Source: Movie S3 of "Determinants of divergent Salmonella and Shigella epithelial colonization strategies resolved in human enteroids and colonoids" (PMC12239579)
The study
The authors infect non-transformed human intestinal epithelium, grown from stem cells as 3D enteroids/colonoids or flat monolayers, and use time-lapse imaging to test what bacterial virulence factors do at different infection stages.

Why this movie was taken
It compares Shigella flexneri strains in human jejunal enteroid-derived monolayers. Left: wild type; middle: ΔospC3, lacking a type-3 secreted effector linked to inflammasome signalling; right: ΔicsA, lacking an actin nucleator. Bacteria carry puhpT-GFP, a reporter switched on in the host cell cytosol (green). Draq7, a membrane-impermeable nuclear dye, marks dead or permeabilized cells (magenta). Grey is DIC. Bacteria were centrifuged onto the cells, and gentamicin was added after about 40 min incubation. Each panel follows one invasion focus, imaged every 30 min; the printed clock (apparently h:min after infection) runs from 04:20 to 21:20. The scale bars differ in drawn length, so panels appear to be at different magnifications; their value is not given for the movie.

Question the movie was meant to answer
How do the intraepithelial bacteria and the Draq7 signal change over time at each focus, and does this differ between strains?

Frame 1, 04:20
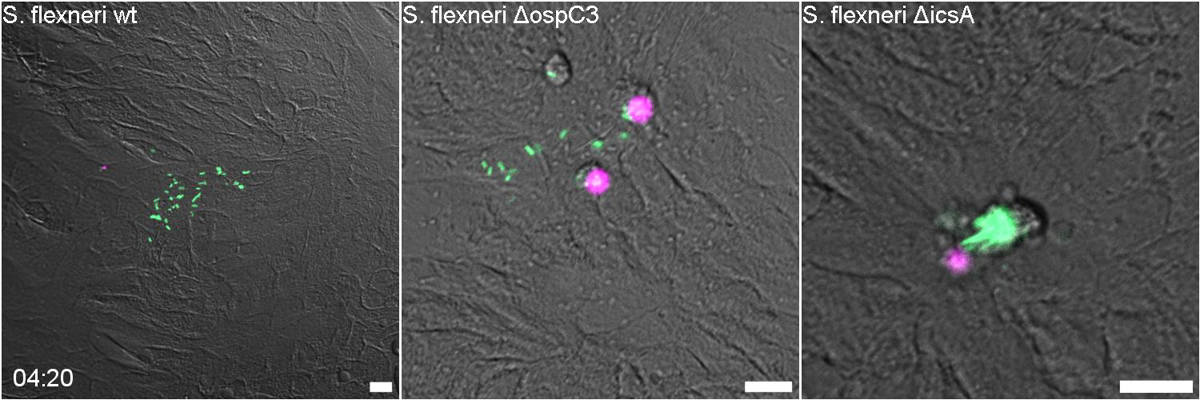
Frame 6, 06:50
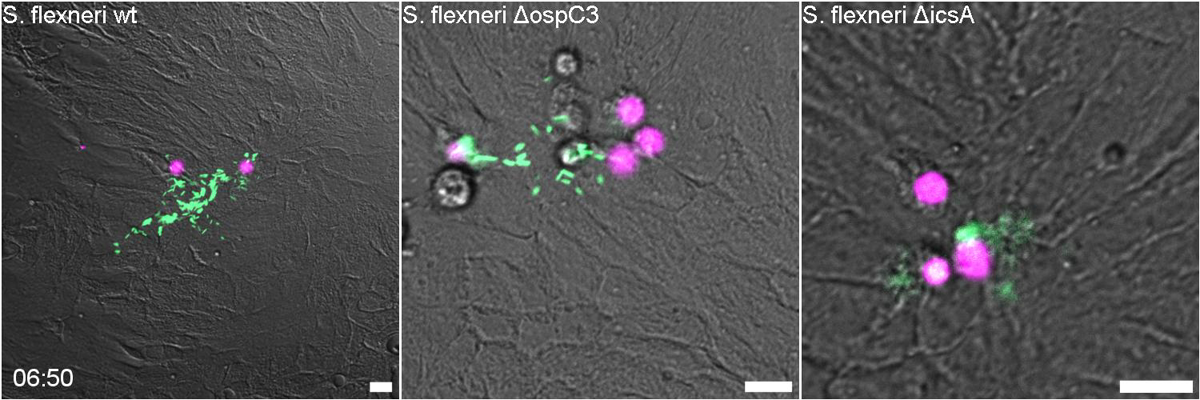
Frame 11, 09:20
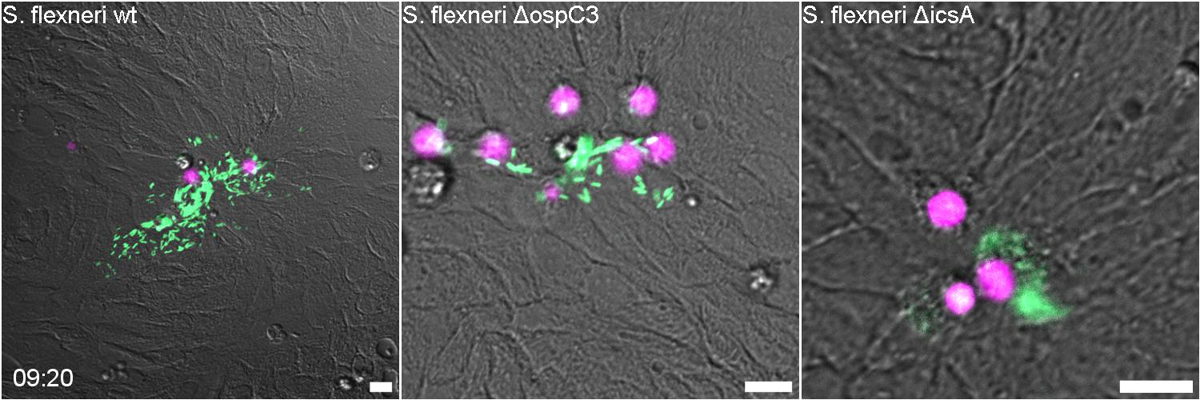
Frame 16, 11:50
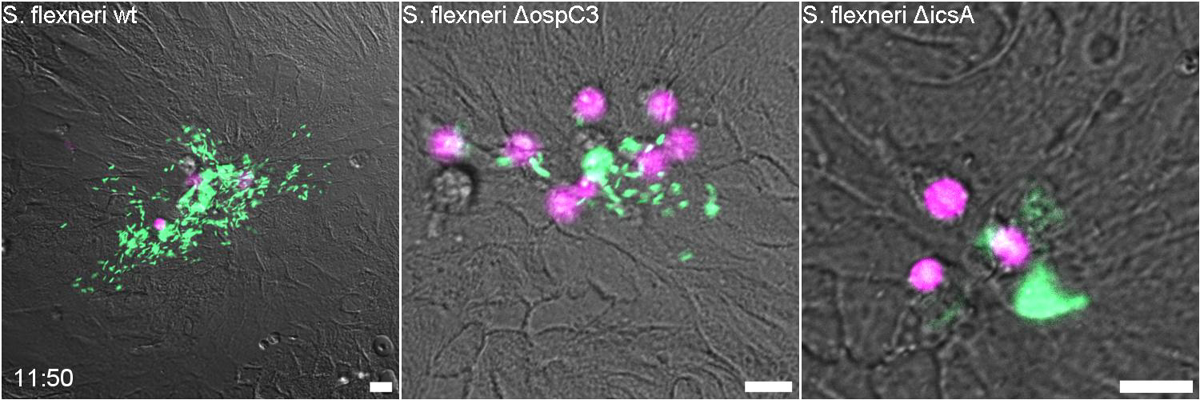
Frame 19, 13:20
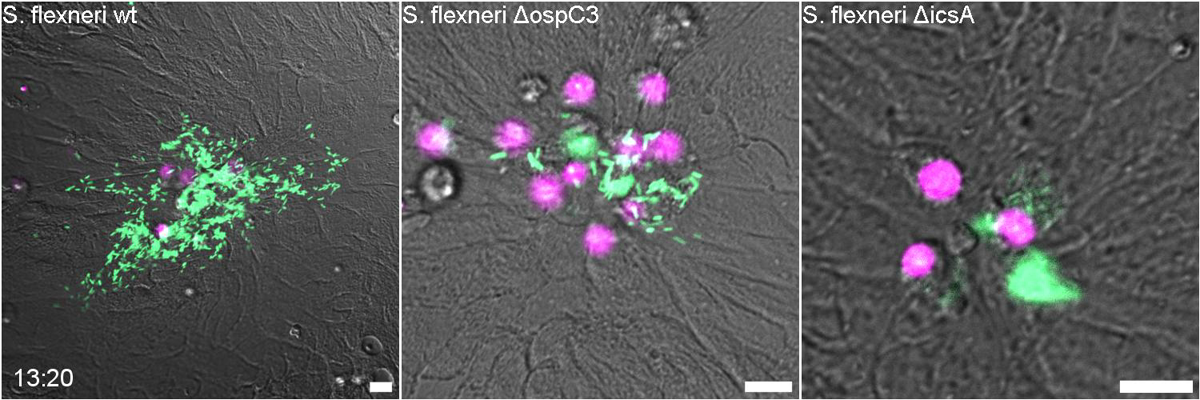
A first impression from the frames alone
Two ΔicsA hosts show the same asymmetric contraction, with bacteria-filled fingers, before rupture. Seen: at 04:20 the first GFP mass already has jagged fingers on one side and a rounded, shadowed edge on the other. By 04:50 it has shrunk beside a newly Draq7-positive nucleus. The second host repeats this shape: one side rounds while fingers form opposite (14:50-15:50), a tail is drawn in (16:20-17:20), and Draq7 enters at 18:20. My notes treated the fingers only in the second host. Inference: a packed host may release its adhesions on one side first, leaving anchored extensions filled with bacteria, as a reproducible stage before lysis. The time from fingers to rupture differs: at most 30 min after the first frame, against about 3.5 h. Alternative: the bacteria may be aligned on host actin cables or packed in rows; from other work, IcsA-independent alignment or movement along actin cables has been described.

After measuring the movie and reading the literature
Bacteria-packed cell reshapes hours before it ruptures
In one of one gut cell that could be followed from start to finish, a mass of non-spreading Shigella lost its point on one side, grew streaks on the other, rounded up and became leaky about 3.5 hours later; a second cell shows a similar shape in just one picture, so a repeated stage is not shown.

Two claims need separating: that packed delta-icsA hosts become lopsided and fingered, and that this is a reproducible contraction stage before lysis. The first holds; the second is unproven. The full sequence is seen in 1 of 1 hosts that could be followed, and the second host offers one frame before rupture. Anchoring, adhesion release and force were not testable: there is no membrane or actin marker and frame registration failed.

In the followed host the bacterial mass points right until about 12:20 and is smooth at left. The right-hand point fades, and from 14:50-15:20 projections appear on the left: at most 3.6 um2 before, 15-28 um2 in frames 23-25. The mass is round at 17:50 and Draq7 appears by 18:20. The picture sharpens at 14:50, so focus was tested. Blurred to roughly earlier sharpness, frames 23-25 keep 11-23 um2 against at most 4.3 um2 before; frame 22 does not pass. Fluorescence clipping also breaks the measure at a strict threshold.

Several measurements go against 'contraction'. The area dips 17% but returns to 194 um2 when round, against 196 before. The fingers lie inside what looks like the host border, and by eye their tips move towards it. Bacteria lining up within a fairly still cell therefore remains a serious rival.

The other host is jagged at -148 deg, against -148 to -171 deg. But thirty minutes after the first frame its green area has halved, its nucleus is Draq7-positive and green debris surrounds it, so rupture and release can explain the loss. Its interval is at most 30 min, against 3.5 h.

No control was available. Scoring a delta-ospC3 mass failed because scattered bacteria merged with it, wild-type hosts overlap, and the other two movies show different experiments. I cannot say that the shape is specific to delta-icsA.

The paper reports clearance of delta-icsA foci by cell death. Fig 4A prints this very focus, fingers included, without comment; Figs S7-S9 show no further delta-icsA host. The nearest paper opened, PMC11057982, describes shrinkage, blebbing and expulsion of injected enteroid cells. What is left as new is one host with bacteria-filled fingers and a long delay. Ordinary asymmetric rounding is my best reading at about 50%. Imaging many hosts every few minutes with membrane and actin markers would decide.

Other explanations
1) First reader's reading, one-sided adhesion release leaving anchored bacteria-filled extensions as a reproducible pre-lysis stage (about 8%). For: polarity flip in host 2; similar finger angle (-148 deg in host 1; -148 to -171 in host 2). Against: sequence in only 1 host; host 1's shrinkage coincides with Draq7 and debris; intervals at most 30 min against 3.5 h; area not lastingly reduced; left tips not shown to be fixed. Its own refuter, fingers forming while the cell border stays still, is not excluded.
2) Bacteria lined up by growth or along host cytoskeleton, border nearly still (about 22%). For: fingers inside the apparent border and reaching it; length nearly constant; area recovers. Against: right-side loss and later rounding also occur. Needs actin imaging.
3) Focus change alone (about 10%). For: edges sharpen at the same frames, and frame 22 fails the blur match. Against: frames 23-25 pass it. In-plane blur only approximates real defocus.
4) Pull or crawl by neighbours closing over the gap left by dead cells (about 10%). For: moving layer and adjacent corpses. Against: nothing measured.
DIC shading as cause of the rim side: dark-side offsets of a free round cell at three frames point in different directions, so a fixed shading direction was not found; weak test.

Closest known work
Nearest opened: PMC11057982 (passages). Same: a primary enterocyte with bacteria or their products delivered to its cytosol shows cell shrinkage, blebbing and expulsion. Differs: murine, Salmonella, 30-60 min after injection, and death occurred also without bacteria delivered. Left as new: only the bacteria-filled left fingers and the 3.5 h delay, in one host.
PMC12239579 (source, opened): same focus and same death outcome; no shape analysis.
PMC7810754 (opened at passages): apoptotic extrusion with uneven actin cables, lamellipodia and anisotropic forces. Same: asymmetric mechanics of cell loss. Differs: not infection, mainly neighbour-driven.
PMC4786538 (opened with actin-cable, stress-fibre and organelle-like terms, a check: no match), so IcsA-independent alignment on actin cables was not verified.
PMC8072224 (cited in a check, not open) and PMC2955089 (cited in a check, not open): titles only; epithelial contractions after bacterial detection, and bacterial-induced extrusion.

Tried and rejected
Frame registration on DIC: r 0.08-0.32, not used. Reading tips against the host's left DIC line: by eye only; tips approach the line at frame 24, not decisive and not in favour of fixed tips. Same shape score on the delta-ospC3 mass: finger values 14.7-80.5 um2 in frames 6-17 because scattered bacteria merge with it; isolated only at frame 18 (solidity 0.95, 4.3 um2); not usable as a control. Wild-type panel: 1 um/px and dense overlap, single hosts not scorable. First segmentation mixed label text and clipped pixels, replaced. Stricter GFP thresholds fail through clipping. DIC shading: no constant direction.

